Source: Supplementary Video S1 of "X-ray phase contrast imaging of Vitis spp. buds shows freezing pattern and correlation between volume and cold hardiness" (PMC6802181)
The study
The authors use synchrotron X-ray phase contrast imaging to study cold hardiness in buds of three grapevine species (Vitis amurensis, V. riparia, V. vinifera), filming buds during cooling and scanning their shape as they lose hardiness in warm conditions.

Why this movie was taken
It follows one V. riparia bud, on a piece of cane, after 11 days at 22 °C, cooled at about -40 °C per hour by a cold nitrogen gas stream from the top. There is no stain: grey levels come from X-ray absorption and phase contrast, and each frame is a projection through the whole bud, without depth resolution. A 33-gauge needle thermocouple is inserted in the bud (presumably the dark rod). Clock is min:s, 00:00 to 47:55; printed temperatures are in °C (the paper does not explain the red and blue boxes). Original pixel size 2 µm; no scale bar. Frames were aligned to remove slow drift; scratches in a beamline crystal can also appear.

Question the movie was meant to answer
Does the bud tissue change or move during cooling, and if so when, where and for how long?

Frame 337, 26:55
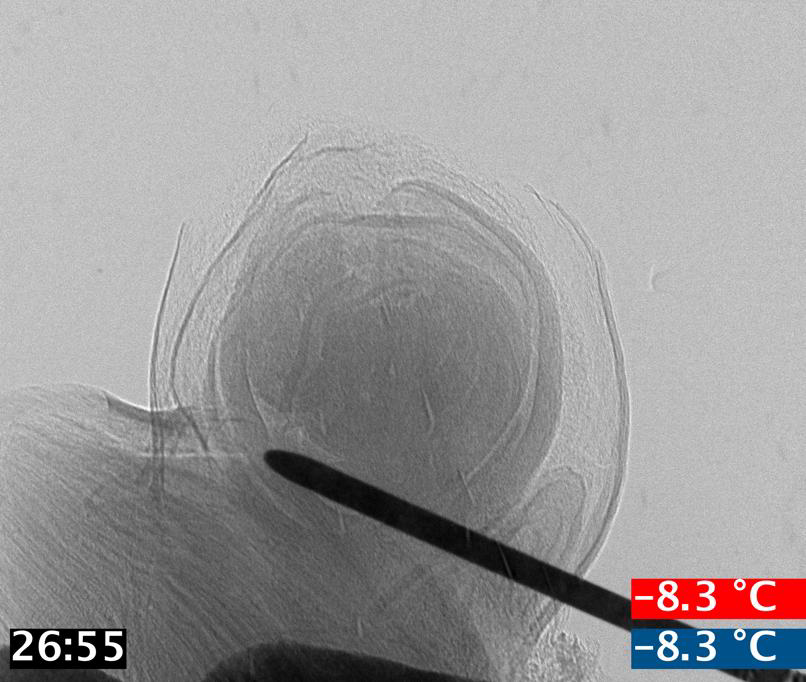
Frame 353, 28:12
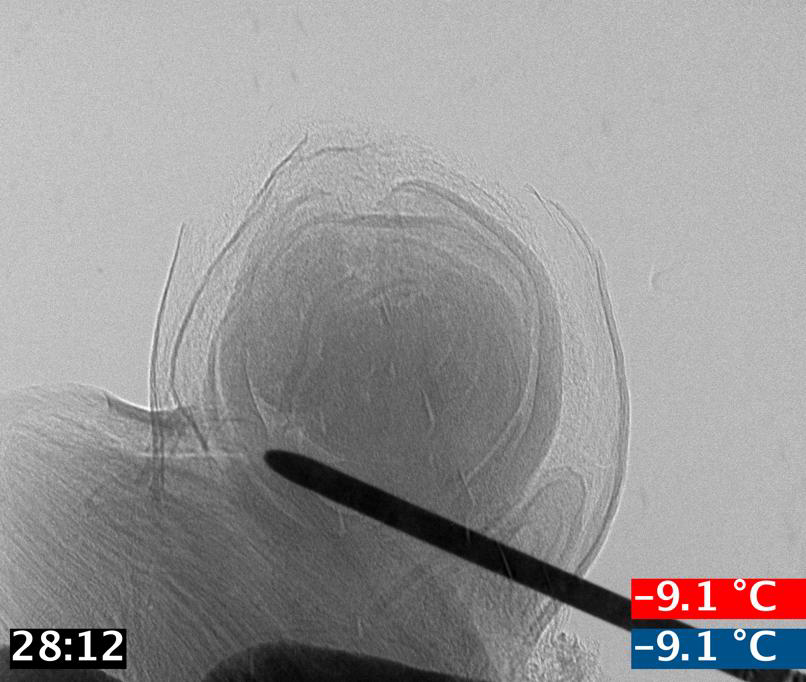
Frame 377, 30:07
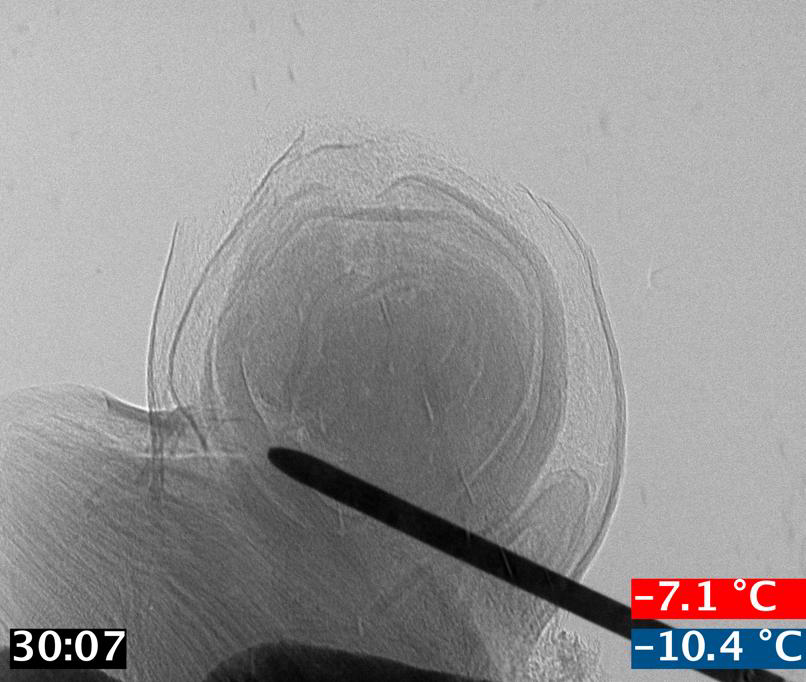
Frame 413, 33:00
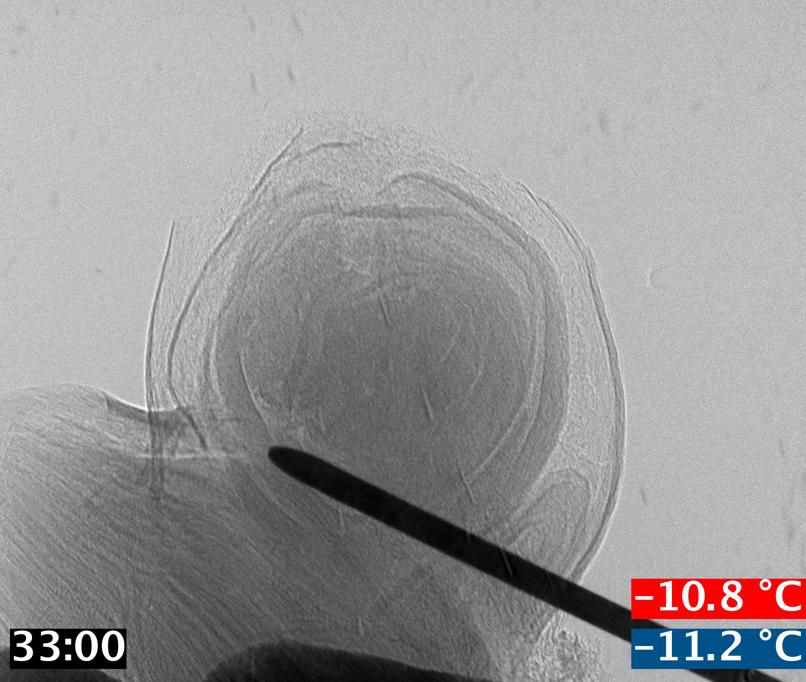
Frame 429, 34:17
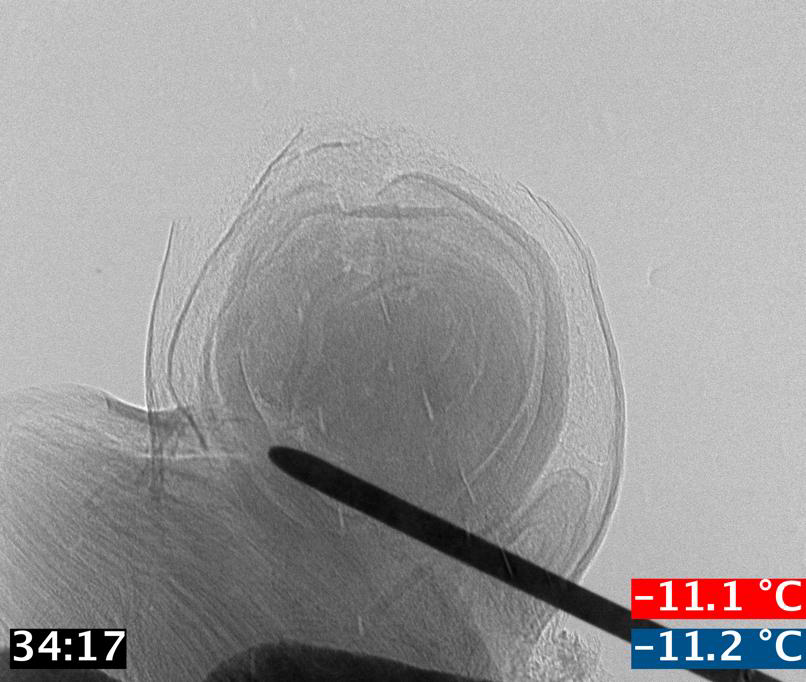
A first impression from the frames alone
Heat budget and swelling can be compared: the first heat burst can account for only a few percent of ice, but the final swelling implies most water froze. Frames: the needle reading rises from -9.4 to a peak of -4.7 °C, then is back within about 0.6 °C of the other readout by 31:24 (frame 393). The primary bud ends about 2% longer and wider. Established: ice formation releases about 334 J per gram and adds about 9% volume. Inference: warming wet tissue by 4.7 °C without heat loss needs only about 5-6% of its water to freeze, which would give only a few tenths of a percent of linear swelling. A 2% swelling in all directions needs most of the water to freeze, so most of the ice should form while heat drains away. The excess temperature over 28:41-31:24, averaging roughly 3 °C, allows this only if the bud loses heat very fast, with a time constant of order 10 s. That is plausible for a bud about 3 mm wide in a gas jet but unproven. If heat loss takes a minute or more, too little ice forms, and the swelling must come partly from layers being pushed apart. The printed temperatures may be interpolated and the depth strain is unseen, so confidence is moderate.

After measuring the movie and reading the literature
A freezing bud swells as heat drains away
In one filmed grapevine bud, freezing warmed the tissue within seconds but most of the swelling came over the next three minutes as heat drained away, and it was large enough to need nearly all the water frozen or layers pushed apart.

Three tests would settle this finding, and none can be run on the files: the bud's own heat-loss time, its thickening toward the viewer, and its water content. One test that could be made went partly against it: swelling matches accumulated heat in V. riparia but lags it in V. amurensis, so the match stands at 1 of 2 testable movies; V. vinifera swelled too little to test.

A supercooled bud warms itself when it begins to freeze. A few percent ice is enough, and the rest must wait until heat leaves. The first reader argued this, and that a 2% swelling strains the heat budget. The idea holds for this bud in timing; the numbers need correcting.

The printed temperatures are as described but interpolated; the published trace peaks near -4.3 °C. Tracking 125 patches gives swelling of 3.7% along the bud and about 2.6% across, while the cane stays within 0.3% and a synthetic dilation is recovered. Masking strong features leaves 3.6% and 2.5%. The inner third shows less growth and no widening.

Swelling starts at the heat burst, yet only about 11% is present ten seconds later. It then follows accumulated excess temperature: 45% against 49% at one minute, 82% against 83% at two, 96% against 98% at three. Freezing paced by heat loss predicts this. Slow spread of ice past a single probe is not excluded. Fits favour a heat-loss time of 15 s or less, and a minute fits badly, but they rest on a digitised plot, one probe and an assumed baseline. For 10 s, 78% of the water freezes; for 30 s, 27%.

The amount is harder to explain. Freezing all the water adds about 7% in volume, or 2.3% per direction. The area alone grew 6.3%. Either almost all water froze and the bud hardly thickened, or organs were pushed apart. Steps near layer boundaries favour the second; projection overlap could mimic them, and no gap is resolved. Optical depth fell only 1.9% in the centre, less than predicted, but the beam was unstable.

The authors report minutes-long expansion and plot the temperature (Figs 6, 7), without strain, heat balance or ice fraction in what I read. Freezing paced by heat loss is standard physics, and larger insect larvae freeze more slowly. This is a quantified single case of a known kind, with opening of layers left as a question.

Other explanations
1. All swelling is ice, nearly complete freezing with little depth strain, about 30%. For: 6.3% area is below the 7.2% limit; most water could be frozen at equilibrium by -11 °C (inference). Against: uneven strain; no known reason for zero depth strain.
2. Layers pushed apart contribute, about 55%. For: no widening of the inner third, steps near layer edges, stronger pale layer lines after freezing. Against: overlap in projection can make steps; no gap resolved; low texture in the centre weakens tracking there.
3. Slow heat loss (a minute or more), mostly mechanical swelling, about 15%. Against: a check fits. For: the V. amurensis main exotherm decays at 37-66 s and its swelling lags heat; swelling need not be proportional to ice.
4. Ice front spreading slowly past the needle sets the pace, rather than heat loss: possible, not excluded, since there is one probe; the paper's centre-before-top sequence fits it.
5. Tilt or alignment artefact, about 5%. For: shear/rotation terms of 1.6/0.5% and needle movement. Against: steady cane, outward motion in several directions, start at the exotherm.
6. Scratches bias motion toward too little; masking changes the whole-bud values little.

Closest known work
PMC6802181 (opened; nearest): same bud, minutes-long expansion coinciding with the exotherm. Left as new: strain values, the heat comparison in one bud, and the mismatch with isotropic ice expansion.
PMC2788418 (opened, keyword passages): fly larvae in synchrotron X-rays distend on freezing; freezing takes longer in larger larvae and at warmer temperatures, as expected if heat loss sets the pace. No strain-heat comparison in the passages read.
PMC4737071 (opened, keyword passages): walnut stems shrink after the exotherm, the opposite sign, as bark loses water.
PMC9724363 (opened, keyword passages): calorimetry of apple bud exotherms, no deformation.
PMC8300598 (abstract only): supercooled droplet freezing in cold air, the physical analogue.
PMC6914373 (abstract only): two-stage potato leaf freezing.

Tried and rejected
Optical depth as a check: gave a smaller central fall than the areal strain predicts and a rise at the top; beam drift, moving tissue and a late illumination change make it indecisive. Heat-swelling match in V. amurensis: came out against, swelling lags (by-eye comparison). V. vinifera: too weak. Heat-loss time from the final cooling tail: not used, since late freezing and the changing gas ramp both affect it. Printed red trace as raw data: rejected, interpolated. First strain script failed on missing values and was repaired. Zero central widening as proof that the core does not swell: not accepted, since the texture is poor and axial strain is present. Seven searches found no paper joining strain and heat integral in buds; titles and abstracts only. My first draft put 5-10% of swelling in the first 10 s; a check gives about 11%.

